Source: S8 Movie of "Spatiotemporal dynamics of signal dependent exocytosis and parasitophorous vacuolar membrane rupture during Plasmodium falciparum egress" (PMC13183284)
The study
The authors use live imaging of Plasmodium falciparum in human red blood cells to follow egress-specific vesicles (exonemes) and the vacuole membrane around the parasites before they leave the host cell.

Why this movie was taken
It looks at schizonts at 40 hours post-invasion, earlier than the egress movies. The line is PfEXP2-mRuby3/PMX-SEP; as captioned, no inhibitor is mentioned (the ML10-treated counterpart is a separate movie). The exoneme protease plasmepsin X (PMX) is fused to super-ecliptic pHluorin (SEP), which is quenched below about pH 6 and fluorescent near neutral pH. Left: transmitted light; right: apparently the SEP channel in grey. The mRuby3 channel does not appear to be shown. The two rows appear to be two separate examples at different magnification; the caption does not explain them. Widefield DeltaVision microscope, 37 °C, one image every 5 s for about 15 min, clock printed. Scale bars 5 µm.

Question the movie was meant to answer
Where is PMX-SEP fluorescence seen in schizonts at this stage, and does it change over 15 minutes, and if so how?

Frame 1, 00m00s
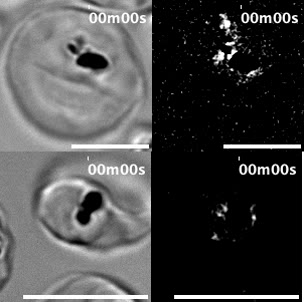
Each parasite here is a *Plasmodium falciparum* schizont growing in a vacuole inside a red blood cell. It digests haemoglobin and crystallises the haem as haemozoin, the dense dark mass in both cells, while its nuclei multiply before it divides into merozoites. In egress, known from other work, rising cGMP activates the kinase PKG, exonemes discharge their proteases into the vacuole, and PMX and SUB1 help set off the cascade that ruptures the vacuole and host membranes. PMX-SEP reports where PMX sits in a near-neutral compartment; PMX in acidic compartments, as exonemes are thought to be (PMC10936178), would be dark. The experiment asks whether a near-neutral pool exists hours before egress, and whether it is stable.

Both host cells are intact, with compact haemozoin and no resolvable merozoites, as expected before segmentation. PMX-SEP already fluoresces in a few irregular patches: a string from the haemozoin toward the host-cell edge and a strip along its far side in the larger example, three groups around the haemozoin in the smaller. In the same line's egress movies, discharge shows as many puncta scattered through a segmented schizont, not as a smooth rim, so a few large patches in an unsegmented parasite probably precede it. They are probably newly made PMX in ER, Golgi or immature exonemes not yet acidified; no organelle marker is shown. The dark gap at the haemozoin fits PMX being absent from the digestive vacuole, but acid quenching and light absorption by the crystal would also hide it there.

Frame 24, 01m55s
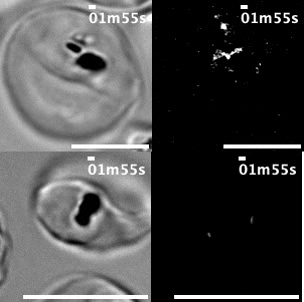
Near-neutral PMX-SEP is being lost from both parasites, site by site, while their host cells stay intact and no scattered puncta of discharge appear. In the larger example, the strip on the far side of the haemozoin fades to about a tenth of its starting display brightness by about 1m10s, and the foci toward the host-cell edge to about a quarter by the end. PMX-SEP beside the crystals keeps about half, as an irregular, branching structure that changes outline between frames. In the smaller example, the patch on the broad side of the haemozoin is gone by about 50 s, although it held the most signal at the start; the other two sites still have more than half at one minute, then dim to flickering foci.

Uniform bleaching should dim all sites of a cell in step, so it cannot be the whole cause. Specks outside the larger cell also fade in the first half-minute, so part of the early drop is optical. PMX compartments acidifying at different times would quench SEP one site after another, and the authors' caption to the companion ML10 movie calls its signal acidification. That signal also declines under ML10, so the fading probably does not need PKG. Movement out of focus could still remove individual patches, and nothing here reports pH separately from PMX amount. The smaller haemozoin crystals shift and turn beside the main mass, probably because they are loose in the fluid digestive vacuole.

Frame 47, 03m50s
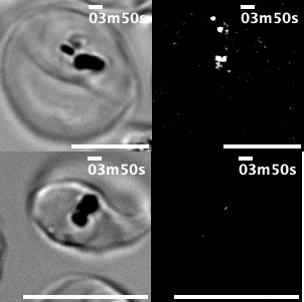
The larger parasite holds its remaining near-neutral PMX almost steady after the early loss, confined to a few sites, and neither parasite discharges it. The branched PMX-SEP structure beside the haemozoin stays near half its starting brightness. It keeps extending an arm along the haemozoin, still clear at 3m35s, then gathers into compact clumps by 3m50s. Two discrete foci persist nearer the host-cell edge, and small dots recur at the same places between them and the cluster in about half the frames. ER tubules or Golgi elements could remodel this quickly, but weak signal and small focal shifts also alter the outline, so this is not proof that PMX is being packed into exonemes. The plateau shows that the loss was not one continuous decline of the whole pool.

In the smaller example, the two surviving sites stay in the same places relative to the haemozoin and flicker from frame to frame, both bright at 3m30s. The flicker is superimposed on a decline to roughly a tenth of the starting signal, so brief returns do not argue against bleaching or quenching; they fit sites close to the detection limit. A lone focus beside the haemozoin at 3m50s lies at the edge of the patch lost in the first minute and lasts a single frame. The haemozoin mass also changes outline, consistent with turning crystals.

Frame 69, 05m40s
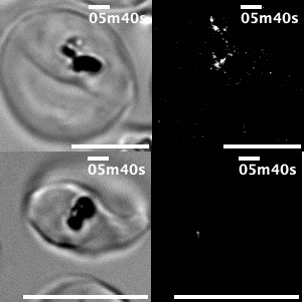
Near-neutral PMX begins to fall again in the larger parasite, and still there is no discharge or visible progress toward egress. The PMX-SEP structure beside the haemozoin opens into a fork by 4m10s and keeps changing shape, holding over half its starting brightness until about 4m20s and then dropping to less than 40% by 5m40s. The two foci nearer the host-cell edge persist, stretching and fragmenting, and dots between them and the cluster return to the same places in about half the frames, far more often than specks elsewhere in the parasite. They therefore mark real PMX-containing sites, although a row of dots does not show that these are joined by membrane or that PMX moves along it. This second loss could be acidification, bleaching or focus. The haemozoin grows a lobe and touches the smaller crystal by about 5m25s, probably as crystals turn in the digestive vacuole.

In the smaller example, PMX-SEP vanishes at 4m45s, then returns by 5m05s as two faint foci, one beside the haemozoin and one nearer the cell edge, at their earlier positions. Sites that return to one place after so brief a gap are more simply at the detection limit than moving. A gap opening in its haemozoin mass probably reflects crystals turning too.

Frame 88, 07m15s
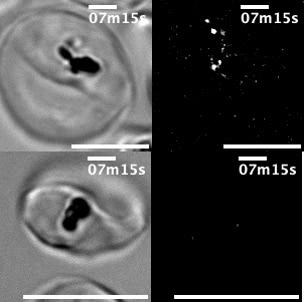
The larger parasite's main near-neutral PMX site keeps dimming, without discharge in either cell. The forked PMX-SEP patch beside the haemozoin breaks into a few compact dots by 6m10s and settles at about a quarter to a third of its starting brightness. One dot on the far side of the main cluster now stands apart from it. The foci toward the host-cell edge dim around 6m40s, then return as two rounded spots by 7m15s. Dots between the two sites keep recurring at fixed places, so PMX occupies a string of separate positions; several Golgi units would fit, since other work finds small Golgi foci near each dividing nucleus's spindle-organising centre (PMC10727503), but immature exonemes or local ER would look similar here.

In the smaller example, two sites on opposite sides of the haemozoin take turns: the one nearer the cell edge leads at 6m10s and 6m45s, the other at 6m30s and 7m15s. Neither site moves relative to the haemozoin, and brightness in one frame does not predict the next, so chance detection of very weak signal probably explains the alternation. It neither shows nor excludes slow quenching or bleaching underneath. Both host cells remain intact; the larger cell's haemozoin stays lobed and joined to the smaller crystal.

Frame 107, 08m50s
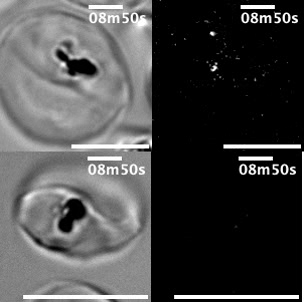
Both parasites retain PMX in the same few near-neutral sites, with no discharge and no step toward egress. In the larger example, the PMX-SEP patch beside the haemozoin loosens into small dots by 8m00s, gathers into a compact body from 8m05s and ends as a small curled cluster, its brightness roughly steady near 30% of the start. The foci toward the host-cell edge alternate between one and two. Such reversible reshaping is not one-way packaging of PMX into exonemes, but weak signal exaggerates it. Dots between the sites are clear at 7m45s and, though sparse at 8m50s, recur at fixed positions through most of this interval, whereas specks elsewhere in the parasite rarely repeat in one place. This strengthens the case for real PMX sites along this string; whether they are joined by ER remains unknown.

In the smaller example, both PMX-SEP sites show at 8m20s, disappear at 8m25s and return together at 8m40s, the one nearer the cell edge then the brighter. By 8m50s only the site beside the haemozoin is faintly visible. Losing and regaining both within seconds, at unchanged positions, again fits weak signal near the detection limit. A small granule now shows beside its haemozoin, probably a loose crystal turning into view.

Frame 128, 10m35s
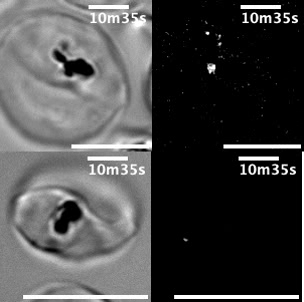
Both parasites still hold PMX at a few discrete near-neutral sites inside intact host cells, with no scattered puncta of discharge. In the larger example, the PMX-SEP cluster beside the haemozoin draws together by 9m10s, changes outline, and is a broad compact body by 10m35s. It is visible in every frame but holds only about a quarter of its starting brightness. The foci toward the host-cell edge dim to specks by 10m00s, then return, with extra dots on the side nearer the cluster. This pool is therefore neither extinguished nor still falling fast, but it is much reduced, and slow bleaching or quenching remains possible. A compact, persistent site suits a Golgi element or a group of immature exonemes better than the ER, which fills much of a multinucleated parasite in other work (PMC10727503).

In the smaller example, both familiar sites are undetectable at 9m40s and 9m45s. The site nearer the cell edge is seen faintly at 9m50s and 10m15s and is distinct again at 10m35s, in the same place relative to the haemozoin as before. No new compartment has to be invoked: a persistent PMX site probably crosses the detection limit. The small granule beside the haemozoin is gone by about 9m05s, consistent with crystals turning.

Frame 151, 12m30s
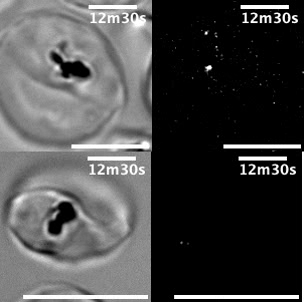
Both parasites keep PMX in the same near-neutral sites, and neither discharges it or advances toward egress. In the larger example, the main PMX-SEP cluster beside the haemozoin is visible throughout, loosening at 11m50s and 12m15s and drawing back into a compact body by 12m30s. The foci toward the host-cell edge nearly vanish around 11m00s to 11m30s; the inner ones return, but the outermost, lasting in earlier intervals, is now almost never seen. A spot between these foci and the cluster appears in about nine frames in ten, so it is a genuine PMX site, though nothing shows that membrane joins it to its neighbours. The faint specks elsewhere are several times denser over the parasite than over the host cytosol, so some come from the parasite, either as dim PMX in ER or as its own background fluorescence.

In the smaller example, the site near the cell edge is faint at 10m55s, clear at 11m00s and 11m30s, and shows as two weak spots at 12m30s, again at its usual distance from the haemozoin. One persistent compartment, dim enough to be missed in most frames, fits this better than repeated exoneme release.

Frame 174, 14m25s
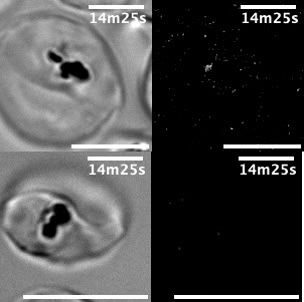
Neither parasite discharges PMX as the recording nears its end; both keep a few weak near-neutral sites inside intact host cells. In the larger example, the PMX-SEP cluster beside the haemozoin is bright until 12m50s, breaks up by 12m55s, is briefly forked around 14m05s and ends as a loose, dimmer patch. It now holds about an eighth of its starting brightness, down from about a fifth at 12m30s. A focus toward the host-cell edge and the spot between it and the cluster still appear in most frames, at their old places. Bleaching and gradual acidification could each produce this further decline, and the movie cannot separate them.

Specks now also lie outside the host cell, so any single one may be noise. They remain about two to three times denser over the parasite than over the host cytosol, and added together they follow the parasite's outline. A faint parasite-wide signal is therefore real, but it could be dim ER, a little PMX at the parasite surface, or background fluorescence.

In the smaller example, the edge site and the site across the haemozoin come and go near detection, both present at 13m30s, 13m50s and faintly at 14m25s. PMX location still fits a persistent ER, Golgi or immature-exoneme pool, unidentified without a marker. The smaller haemozoin crystal of the larger cell separates from the main mass again.

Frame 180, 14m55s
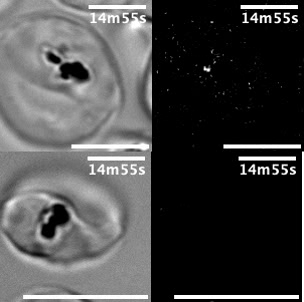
Neither parasite discharges PMX before the recording ends, and both host cells stay intact. In the larger example, the PMX-SEP cluster beside the haemozoin brightens slightly by 14m35s, is compact at 14m45s and ends as a tight pair of spots. The rise is small: the cluster reaches only about a sixth of its starting brightness, so part of the dimming at 14m25s was temporary but the long decline stands. The sites toward the host-cell edge no longer stand out from the noise.

In the smaller example, both familiar sites show at 14m30s, then one at 14m40s and the other at 14m45s, before disappearing and leaving only a doubtful speck elsewhere. Having faded this briefly before, they are probably below detection in these last frames, within a signal that has fallen to a few per cent of the start.

Over 15 minutes, then, near-neutral PMX occupies a few sites fixed within the parasite and loses most of its fluorescence, at different rates from site to site, without the scattered puncta of discharge. PMX passing from near-neutral secretory membranes into acidifying exonemes would produce this, and bleaching would add to it. ER, Golgi or immature exonemes carrying newly made PMX are the likeliest homes, but that needs an organelle marker, and PMX already in acidic exonemes would be invisible here.

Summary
Each schizont makes plasmepsin X (PMX) before it needs it for egress. From other work, PMX passes through the secretory pathway into acidic exonemes (PMC10936178), which discharge into the vacuole after PKG activation. The SEP tag reveals PMX only where pH is near neutral.

At 00m00s both parasites, unsegmented beside compact haemozoin, held several PMX-SEP patches. By two minutes displayed signal had fallen to about a third in the larger example and a tenth in the smaller, at different rates from site to site. The larger cell's cluster beside the haemozoin then held near half its starting brightness until about 4m20s, fell to about a quarter by 10m00s and a sixth by 14m55s. A string of weaker sites toward the host-cell edge stayed in place and faded last to noise. In the smaller cell two sites flickered at fixed positions until 14m45s. Both host cells stayed intact.

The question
The movie shows where near-neutral PMX is: a few irregular sites within the parasite, near the haemozoin and toward the periphery (00m00s). It changes mainly by loss. No scattered puncta appear like those of exoneme discharge in this line's egress movies (03m50s, 08m50s, 12m30s, 14m55s). A haze over the larger parasite, with a faint border, emerges only when many frames are combined; its source is unknown.

The cause of the loss is not settled. Unequal fading argues against bleaching alone; PMX compartments acidifying would quench SEP, the authors' term in the ML10 companion movie, where the signal also declines. That makes a PKG-independent change likely, but bleaching and focus contribute and no pH-insensitive reference is shown. ER, Golgi or immature exonemes could house the signal, and two cells cannot establish what is typical.

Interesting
First, the larger parasite's main PMX cluster is visible in every frame from 01m55s, and weaker spots recur at fixed places between it and the host-cell edge. These could be separate Golgi units or groups of immature exonemes. I am confident that they are real, unsure of their identity. Co-imaging ER and Golgi markers in fast z-stacks would test it.

Second, neighbouring sites lose signal at different times: in the smaller cell one patch is gone by about 50 s while two others keep more than half at one minute. Site-by-site acidification would do this, with moderate to low confidence. A pH-insensitive tag on PMX, a bleaching control and ammonium chloride neutralisation would separate quenching from loss. The second-to-second flicker in the smaller cell is probably only weak signal.

Third, haemozoin crystals rearrange while PMX stays undischarged: a gap opens in the smaller cell's mass by about 4m40s, and the larger cell's mass becomes lobed and touches its neighbour by about 5m25s. This suggests fluid digestive vacuoles in living parasites. I am confident of the changed outlines, less of the cause. Faster imaging with a digestive-vacuole marker, compared with killed parasites, would test it.

